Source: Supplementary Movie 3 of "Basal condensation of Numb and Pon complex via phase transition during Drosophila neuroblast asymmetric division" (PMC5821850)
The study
The authors examine how the cell fate determinant Numb and its adaptor Pon (Partner of Numb) bind each other, using purified proteins, cultured cells and dividing fly neuroblasts.

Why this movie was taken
It is a test-tube experiment with no cells. Two purified Drosophila fragments, the Numb PTB domain and Pon A1B3 (Pon residues 1-228), were mixed beforehand and had formed droplets (150 µM Numb PTB and 50 µM Pon A1B3 in the matching figure). A short synthetic phosphorylated peptide, pPon, is added to the mixture; the exact moment of addition in the movie is not stated. Single grey panel, transmitted light (apparently DIC) in a thin flow chamber of slide and coverslip; no fluorescent marker. The printed clock runs from 00:00:00 to 00:04:59, read here as hours:minutes:seconds, so about 5 min over 500 frames, about 0.6 s apart. No scale bar is given.

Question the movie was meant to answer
Does adding the pPon peptide affect the pre-formed Numb PTB/Pon A1B3 droplets, and if so, how and when?

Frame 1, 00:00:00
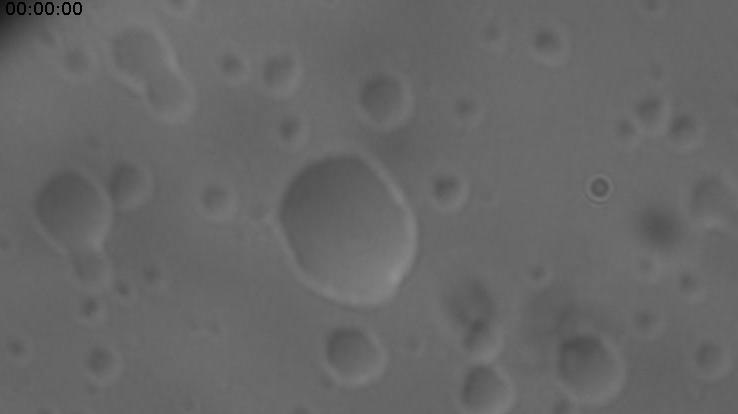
Two purified protein fragments have condensed into dense droplets surrounded by a dilute solution of the same molecules. Pon A1B3 probably carries several Numb-binding motifs (its name suggests repeated A and B segments), so one Pon chain can engage several Numb PTB domains. If each PTB can also contact more than one motif, the pair builds a branching network that separates from solution once concentrated enough. In dividing neuroblasts, Pon helps concentrate Numb in a basal crescent, and condensation of this kind could contribute.

The peptide pPon presumably occupies a motif-binding surface on the PTB domain. As a short ligand it should cap that site without bridging molecules, so the test is whether these weak, reversible links hold the droplets together.

At clock zero the condensed phase is intact: many droplets of very different sizes stand out through their higher refractive index, with smooth, continuous edges and even interiors. Most are round, as surface tension would make them. The peanut-shaped and touching pairs suggest incomplete fusion, though one still frame cannot show it. The largest droplet is slightly angular, perhaps from a recent merger or contact with the glass. Nothing yet shows that the peptide has arrived.

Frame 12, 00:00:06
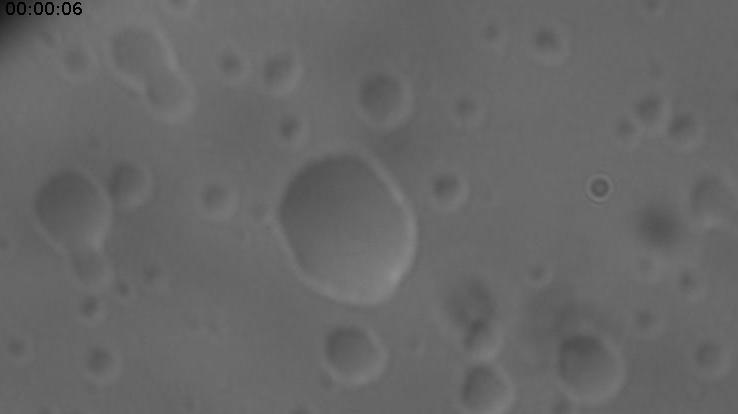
The condensed phase holds steady over these six seconds: the Numb PTB/Pon A1B3 droplets keep their sizes, outlines and contrast against the surrounding solution, so there is no sign yet that pPon is breaking the network. Either the peptide has not reached this part of the chamber, or too few PTB sites are occupied to matter. The frames cannot separate these, but the interval serves as a short baseline.

The droplets also stay in place, even the small ones, which suggests that most have settled and stuck to the glass. The peanut-shaped and touching pairs neither merge nor round up, and the largest droplet stays angular, but six seconds is too short to read much into this. In the same study's peptide-free movies, necks between touching Numb PTB/Pon droplets take minutes to fill, and droplets on the glass develop straight flanks and corners as they spread. A past merger, slow flow of the condensate and pinning to the glass therefore all remain possible, and stable shapes do not mean the molecules inside are immobile.

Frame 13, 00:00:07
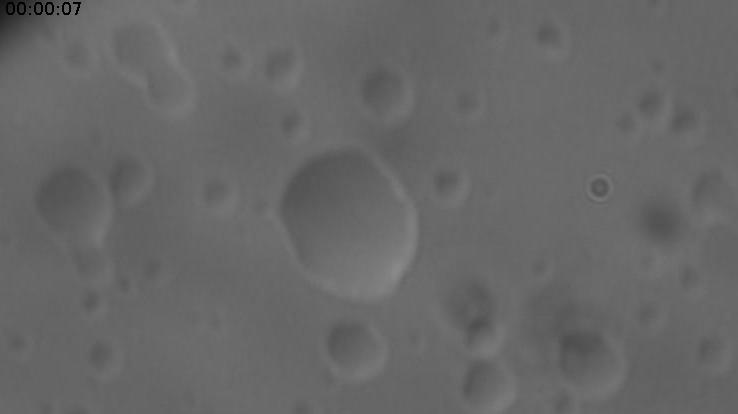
The Numb PTB/Pon A1B3 network still holds. The largest droplet keeps its size and angular outline, the peanut-shaped and touching pairs stay unmerged, and even the small droplets, which have the most surface for their volume and should be among the first to shrink, persist. Their edges look slightly softer, but a small focus change explains that better than protein leaving the droplets, because no outline has shrunk.

What is new is a small displacement shared by large and small droplets alike, with their spacing preserved. Droplets suspended in a flow would probably move at different speeds, so this fits condensates stuck to glass that itself shifted, and supports the earlier idea of adhesion. Liquid entering the chamber could have nudged it, perhaps carrying pPon, but ordinary stage drift would look the same. The shift therefore does not mark the peptide's arrival.

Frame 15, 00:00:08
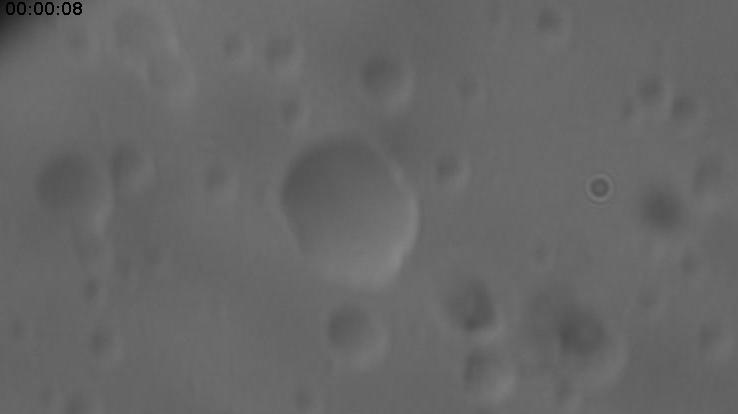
The Numb PTB/Pon A1B3 condensates still show no dissolution that can be separated from a loss of focus. Contrast drops in less than a second across large and small droplets alike, and the peanut-shaped pair nearly fades out, yet the largest droplet keeps its width and angular outline. If pPon were capping PTB sites and releasing protein, the smallest droplets should probably shrink first, but most remain at their former sizes.

The droplets also shift together again, farther than before, with their spacing largely kept, which again fits adhesion to moving glass. This movement separates condensate from dirt. The two diffuse bodies near the lower droplets stay put like the ringed spot and look darker only because droplets slide beneath them, so they are probably dirt in the optics. The dark, blurred body at the other end of the field moves with the droplets, so it is in the sample, probably a droplet at another depth. Sideways and focus movement together could come from the chamber being disturbed as peptide is added, though stage drift remains possible. The smallest, faintest droplets are now too blurred to judge.

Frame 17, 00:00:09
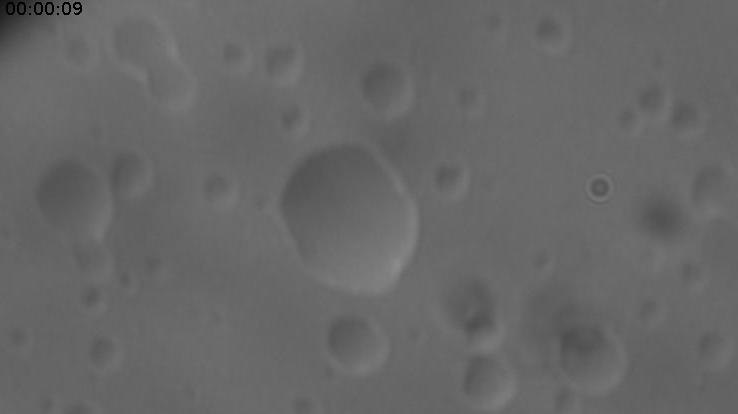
The Numb PTB/Pon A1B3 condensates are still intact, and the fading at 8 s was a loss of focus rather than dissolution. Over about a second the edges sharpen across the field, and the peanut-shaped pair regains its full outline and narrow neck. Many of the smallest droplets, too blurred to judge before, are visible again. Protein leaving the droplets would not restore the same bodies in the same arrangement so quickly, so pPon has not measurably dismantled the network here.

The droplets now move back together toward their starting positions, with the largest keeping its width and flattened sides, which again fits adhesion to glass that was pushed and released. As they return, a round droplet edge emerges from beneath one of the dark, diffuse bodies, which itself stays fixed with the ringed spot. The overlap hid part of that droplet; nothing has grown or formed there. A push and release of the chamber would suit someone adding the peptide, but the movie does not show it.

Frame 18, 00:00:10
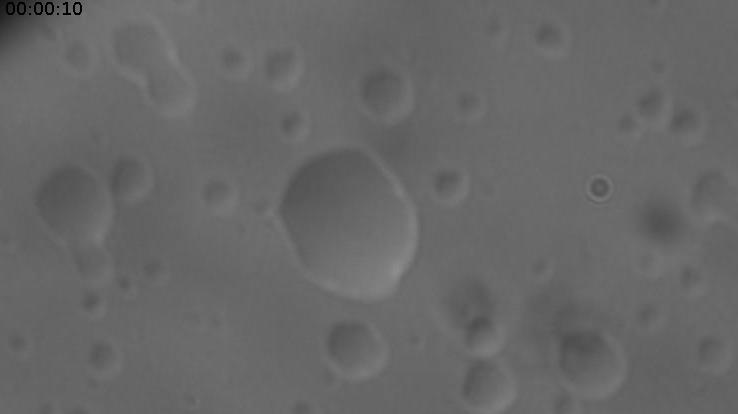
The Numb PTB/Pon A1B3 condensates remain intact, with no sign that pPon is loosening the network. The largest droplet keeps its width, and the small droplets are still present and no smaller as focus improves further, so the 8 s fading reversed without visible loss of condensed phase.

With sharper edges, the largest droplet's flattened flank ends in a small point on the side nearest a tiny neighbour, as it did at the start. Its edge is probably touching that neighbour or pinned to the glass: in the study's peptide-free movies, spreading droplets carry similar corners where they meet small neighbours. The peanut's neck also persists, but those droplets take minutes to merge, so its survival over seconds says little about how fluid the condensate is.

The droplets move back farther, past the fixed ringed spot, and a droplet slides clear of the equally fixed diffuse body, showing its round outline through displacement rather than growth. The peptide's arrival remains undetectable.

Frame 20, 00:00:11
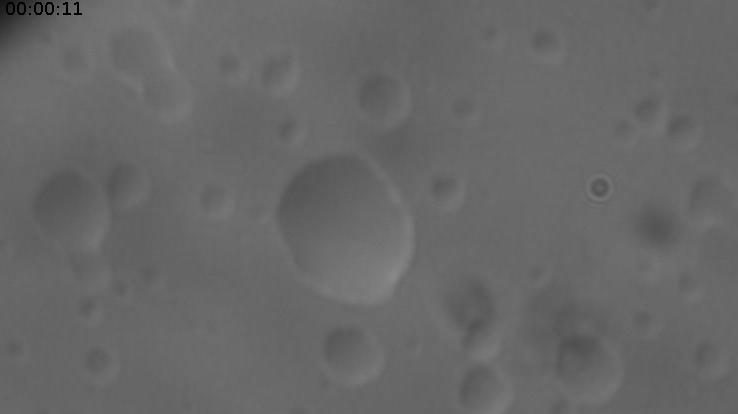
The Numb PTB/Pon A1B3 condensates remain intact, with no change that can be assigned to pPon. The largest droplet keeps its width and angular outline, and the peanut-shaped body keeps its neck. The smallest droplets fade, but larger ones soften at the same time without shrinking, so another slight loss of focus explains this better than protein escaping into solution. A few of the faintest are again too blurred to judge.

The small point on the largest droplet's flank is also less distinct. It could be relaxing under surface tension, but because every edge blurs together, this does not yet weaken the case for pinning or contact with the tiny neighbour.

The droplets shift together past the fixed ringed spot once more, still as expected if they are stuck to moving glass. If peptide has reached them, too few PTB–Pon links have been lost to release visible amounts of protein.

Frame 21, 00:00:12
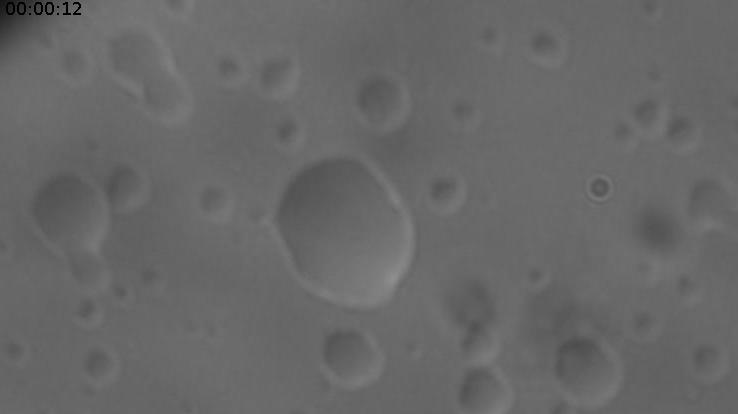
The Numb PTB/Pon A1B3 condensates are still intact, and the small point on the largest droplet's flank was only blurred at 11 s, not relaxed away. As focus improves, it reappears on the side facing the tiny neighbour, looking like a thin bridge to it. The corner is probably held by contact with that neighbour or by pinning to the glass, as at similar corners in the study's peptide-free movies, though overlap of their optical edges could exaggerate the link.

The left-hand large droplet and the smaller body below it are also clearly joined at a narrow waist, like the peanut. This is an existing contact seen more sharply rather than a new fusion, since neither body has moved toward the other.

The largest droplet keeps its width and faint small droplets become visible again, so pPon still has no detectable effect on the amount of condensed protein.

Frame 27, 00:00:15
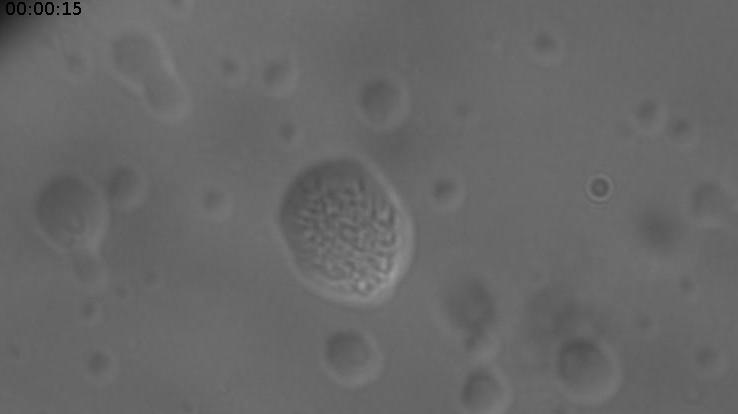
The Numb PTB/Pon A1B3 droplets begin to dissolve at about 14 s, and the largest starts breaking up internally half a second later, the first convincing sign that pPon has arrived. Within about a second the smallest droplets lose most of their contrast and many mid-sized ones about a quarter, while the largest keeps an equally sharp outer edge, so a focus change does not explain the loss. The tiny neighbour on its flank fades along with the bridge, and the corner there smooths. Small droplets have more surface for their protein, so pPon capping PTB sites would empty them first.

The largest droplet's interior stays even until 14 s. Then, within one frame interval (about 0.6 s), fine, winding domains appear across most of it, and they sharpen in the next frame, while a smoother margin and nearly the full outline remain. Peptide probably diffused in until the weakened network became unstable, separating into protein-rich and solvent-rich regions. The near-simultaneous, evenly spaced pattern suggests spinodal-like demixing, though dense vacuole formation or surface wrinkling is possible. In DNA droplets cut by enzymes, dilute vacuoles likewise appeared only in certain larger droplets [PMC10275875]. The large left-hand droplet shows a few faint internal marks.

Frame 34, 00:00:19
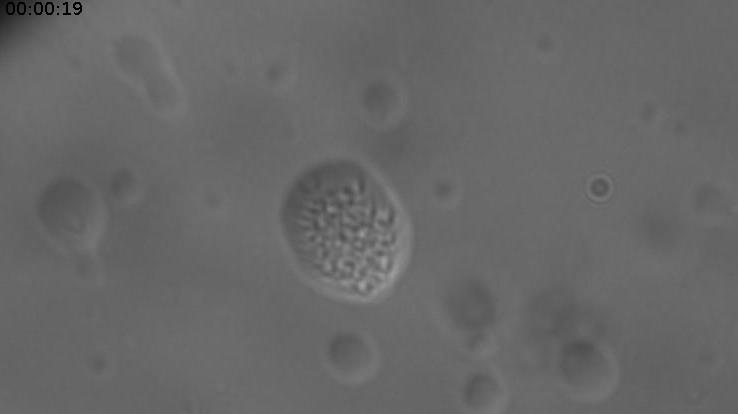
The Numb PTB/Pon A1B3 condensate is now dissolving across the field, and the smallest droplets go first. Several tiny ones fade steadily until they are undetectable, while small and mid-sized neighbours lose contrast and their outlines draw in slightly. The largest droplet stays sharp throughout, so defocus does not explain the fading. The dark, blurred body that had moved with the droplets fades too, as expected for condensate at another depth, so the loss is not confined to one plane. pPon is probably capping PTB sites and releasing protein through the droplet surfaces; small droplets hold less protein per unit of surface, so they run out sooner. Their falling contrast may also mean thinner or less dense condensate.

Inside the largest droplet, the domains become much more distinct, with their contrast rising by more than half in four seconds, but their number and spacing change little. Protein is therefore probably still moving out of the pockets and into the walls between them, and merging of pockets has barely begun. Its outline shrinks only slightly, so the interior is reorganising faster than protein escapes, probably because small peptide enters faster than large protein leaves.

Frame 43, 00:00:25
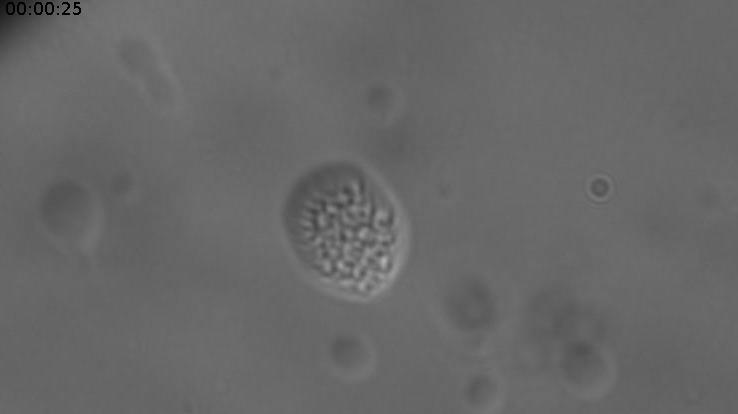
The Numb PTB/Pon A1B3 condensates keep dissolving, and the loss now reaches mid-sized bodies. Several of the smallest droplets become undetectable, and the small droplet on the largest one's right flank is almost gone. The peanut-shaped body narrows and fades, as does the small body below the left-hand droplet. The mid-sized droplets lose contrast faster than width. If their edges are pinned to the glass, they may be thinning in place, though peptide could also be lowering the protein density inside them.

The largest droplet draws in only slightly and keeps its flattened flank. Its protein-poor patches become clearer, a little larger and slightly fewer, but many hold their positions, so neighbours are only beginning to merge. Large-scale flow inside is not evident; high viscosity or attachment of the patches to the glass could explain this. The left-hand droplet's faint internal marks disappear without developing a similar texture, so this internal breakup may depend on droplet size or thickness.

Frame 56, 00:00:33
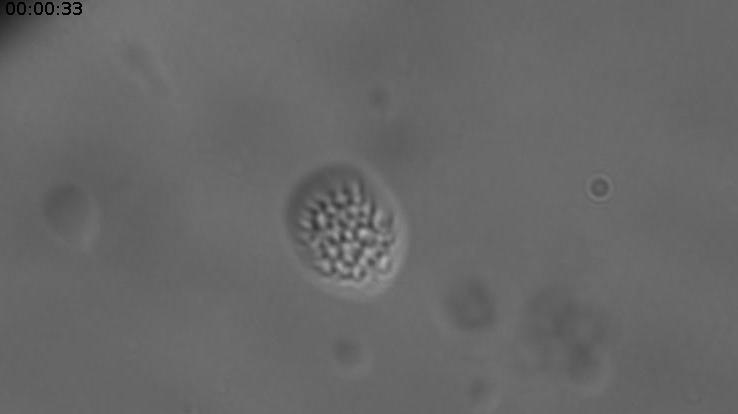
The Numb PTB/Pon A1B3 condensates continue to dissolve from small to large. The small droplet on the largest one's right flank and the small body beside the left-hand droplet fade out completely, the droplets just above and below the largest one shrink to faint remnants, and the peanut-shaped body is reduced to a trace. The left-hand droplet also narrows and fades. This steady loss, with no regrowth, fits continued capture of PTB sites by pPon, which would leave too few bridges to hold the protein together.

The largest droplet draws in only slightly, but its patchy interior retreats from the lower edge, leaving a broader smooth margin. Protein-poor pockets there may have opened into the surrounding solution, or the edge may have thinned. Deeper in, the pockets become fewer, by roughly a quarter in eight seconds, as well as wider and more distinct, so coarsening is now under way. Many still keep their places, so neighbours probably merge locally rather than being stirred by flow.

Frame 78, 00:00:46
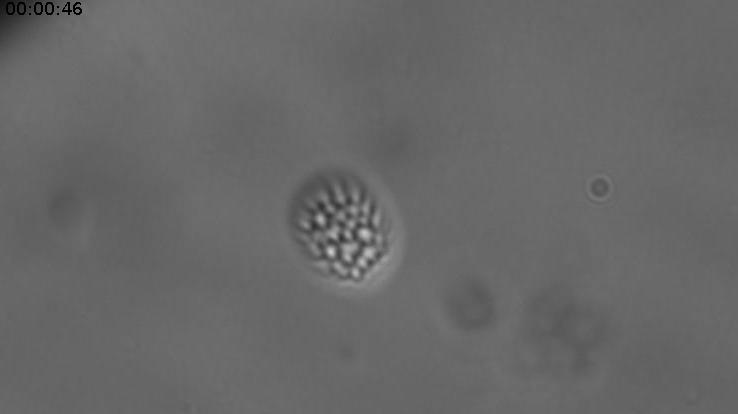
The largest Numb PTB/Pon A1B3 condensate is now almost the only one left, and its interior keeps coarsening while its outline draws in slowly. The remnants just above and below it fade until barely detectable, the last trace of the peanut-shaped body nearly disappears, and the left-hand droplet thins to a faint shadow. Size therefore still sets survival, as expected if pPon frees protein that must escape through the surface.

Inside the largest droplet, the protein-poor pockets become fewer, broader and more distinct, separated by narrow protein-rich walls, so it increasingly resembles a foam. Neighbouring pockets probably merge as these walls thin, although their overall arrangement persists. Along the upper edge, pockets lengthen toward the margin and the smooth cap there narrows; they may be growing into the remaining dense protein or starting to open outward.

Blurred particles sweep across the field in one direction between about 34 and 44 s, while the largest droplet stays put. Solution is therefore flowing past condensate stuck to the glass. Such flow could bring peptide and carry freed protein away, so dilution may help dissolution along with PTB capping.

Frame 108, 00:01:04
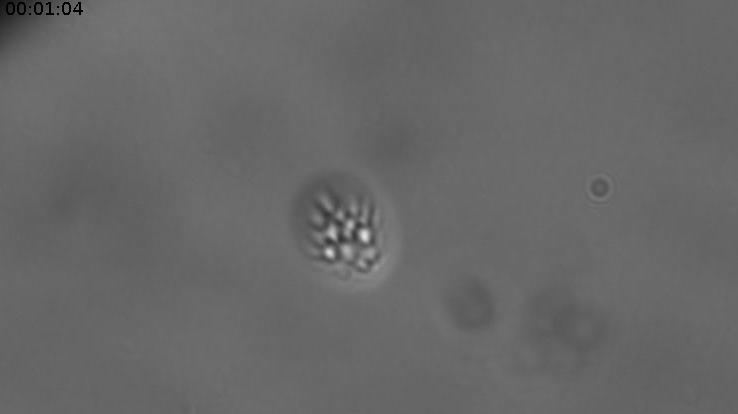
The largest Numb PTB/Pon A1B3 condensate is now losing its foam-like structure from the edges inward, faster than its outer outline shrinks. Upper pockets fade and the smooth cap there broadens and pales, so the cap's narrowing at 46 s did not continue. The outline draws in only slightly, so the rim is probably thinning or becoming less dense as pPon frees protein.

Between the remaining walls, pockets become fewer, and several central ones grow more distinct until about 61 s. By 64 s, the wall along the lower edge has broken up and the strongest pocket beside it has abruptly dimmed, while neighbouring pockets stay sharp. This local change makes defocus unlikely and suggests the pocket opened into the surrounding solution or its walls collapsed. Slow thinning therefore appears to end in rapid wall failure, although a single optical plane cannot show where the pocket opened.

The faint remnant below disappears, and the left-hand droplet's shadow becomes almost indistinguishable from background.

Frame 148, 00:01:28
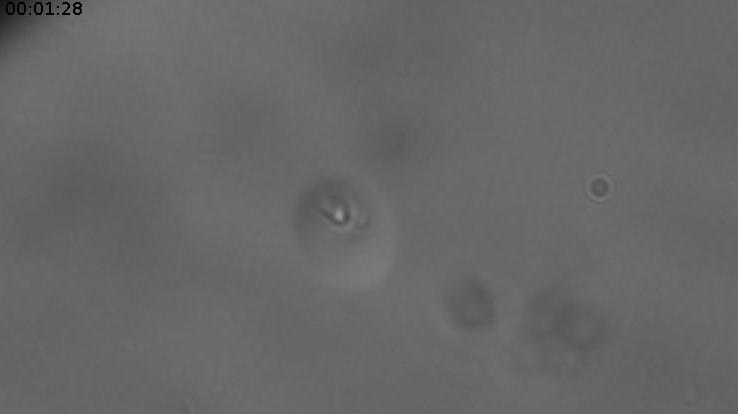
The largest Numb PTB/Pon A1B3 condensate loses almost all its foam-like interior, yet it does not vanish with it. The pockets fail one after another, mostly from the lower edge inward: those on the right side by about 72 s, the lower left by about 74 s, its neighbour above by about 79 s and the centre by about 85 s, leaving one clear pocket in the upper middle at 88 s. Several pockets become most distinct as the loss reaches them, then dim within seconds, which again fits walls thinning slowly and then giving way. A pair of weak outlines near the lower right lingers until about 80 s, so some walls outlast the pockets they enclosed.

Each vacated area takes on the same smooth shading as the rim rather than matching the background. The outline also draws in steadily, losing roughly a fifth of its area in these 24 seconds, so protein is leaving from the edge while the foam collapses and strict pinning of the rim is unlikely. A low-contrast body remains, probably thin or dilute condensate. Pockets may have emptied into the solution and let this material close over, or the walls may simply have dissolved as pPon capped more PTB sites. A single optical plane cannot separate these.

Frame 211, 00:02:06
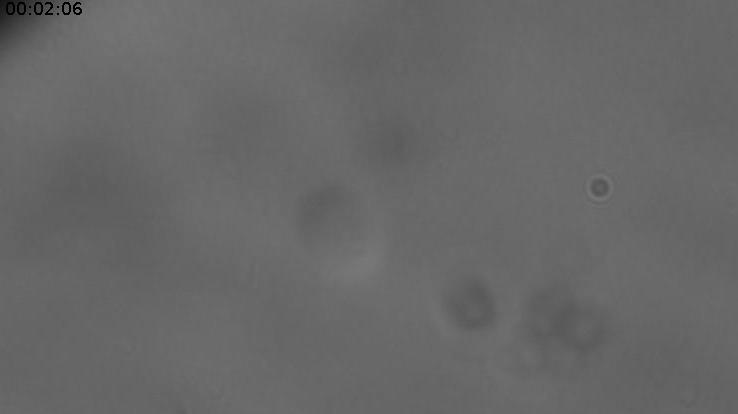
The last Numb PTB/Pon A1B3 condensate loses its remaining internal structure and is now a smooth, fading body. The final pocket narrows and dims from 88 s, is faint at 100 s and is gone by 106 s. This fading is more gradual than the abrupt failures of its neighbours, so it fits the last dense walls dissolving, or the pocket closing, better than sudden bursting.

From then on loss is slow. By 126 s the body's contrast falls by about a third while it narrows much less, and its margin softens. Shading is concentrated at two opposite rims around a neutral centre, which in DIC means a flat top with sloping edges, so the residue is probably a thin film rather than a dome. The softened margin could mean the boundary between dense and dilute phases is itself disappearing, though such low contrast cannot prove it, and no other condensate is left to check the focus. Particles still drift past in the surrounding solution while the film stays in place, so it remains attached to the glass. No droplets re-form anywhere, so the dissolution shows no reversal, with pPon probably still keeping PTB sites capped.

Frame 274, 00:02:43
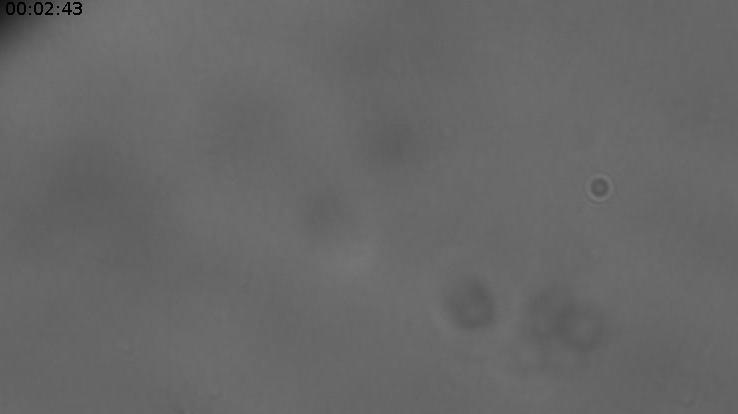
The last Numb PTB/Pon A1B3 condensate is almost gone. It loses its outer boundary without breaking apart, and its shading fades steadily from 126 to 163 s, halving to a weak trace with no clear edge. The shaded area also narrows from all sides, so strict pinning of its rim to the glass is unlikely, although a faint rim dropping below detection would look similar.

This slow ending suggests the residue is not simply freed protein. Particles in the solution drift across the field and would cover the residue's width in a few seconds, so unbound protein at that height should be swept away. Some PTB–Pon links, or adsorption to the glass, are therefore probably still holding protein there while pPon keeps new links from forming. Flow is slowest right beside the glass, however, so slow diffusion of peptide or freed protein in that layer could also limit the rate. No droplets re-form.

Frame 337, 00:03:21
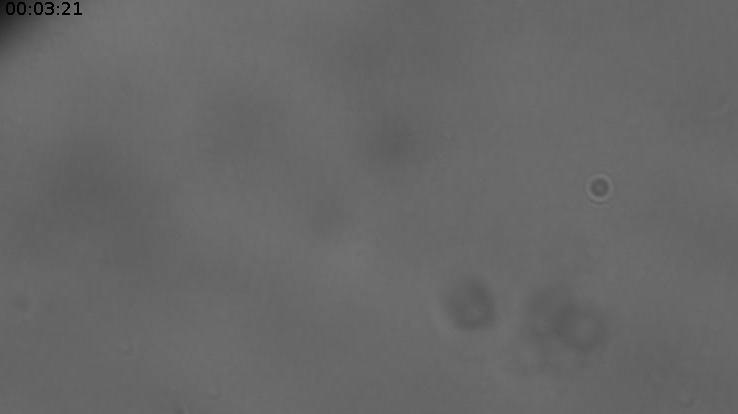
The last Numb PTB/Pon A1B3 condensate is now close to undetectable, and its remaining protein leaves gradually. The residue's shaded side and its paired bright side fade together from 163 to 201 s, with no new edge, pocket or sudden break. In DIC, a paired loss means that the extra optical path through this spot is flattening out, as expected if protein is thinning or spreading into the solution. Overall lighting holds steady, so it does not explain the loss.

Contrast halves in these 38 seconds, about as fast as in the previous interval. A steady fractional loss is what one would expect if the remaining PTB–Pon links or glass-adsorbed molecules let go independently and pPon prevents them from rebinding, but slow diffusion beside the glass could look the same.

No droplets visibly re-form, so the loss of condensed phase persists. A faint speck at the far left has just drifted in from the edge of the field along the same direction as earlier particles, so it is carried by the solution rather than condensing in place.

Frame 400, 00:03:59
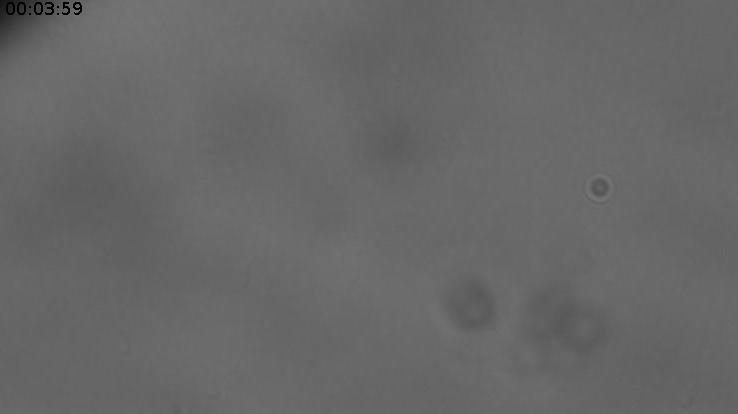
The Numb PTB/Pon A1B3 mixture now stays dispersed, with almost no condensed phase left to lose. The last trace of the largest droplet weakens by about two-thirds from 201 to 239 s, until its faint shaded and bright sides barely stand out from the uneven background. No rim, pocket or new droplet appears, so pPon probably still occupies enough PTB sites to keep the bridging network from rebuilding. Dilution by the added liquid could also hold the proteins below their condensation threshold, and this movie has no added-buffer control to separate the two.

The speck that entered at the far left drifts steadily across the field and leaves at the upper edge by about 218 s, so it was a passing particle and not the start of re-condensation. The solution is therefore still flowing, probably more slowly than when fast particles crossed earlier, which keeps washing-out of freed protein possible.

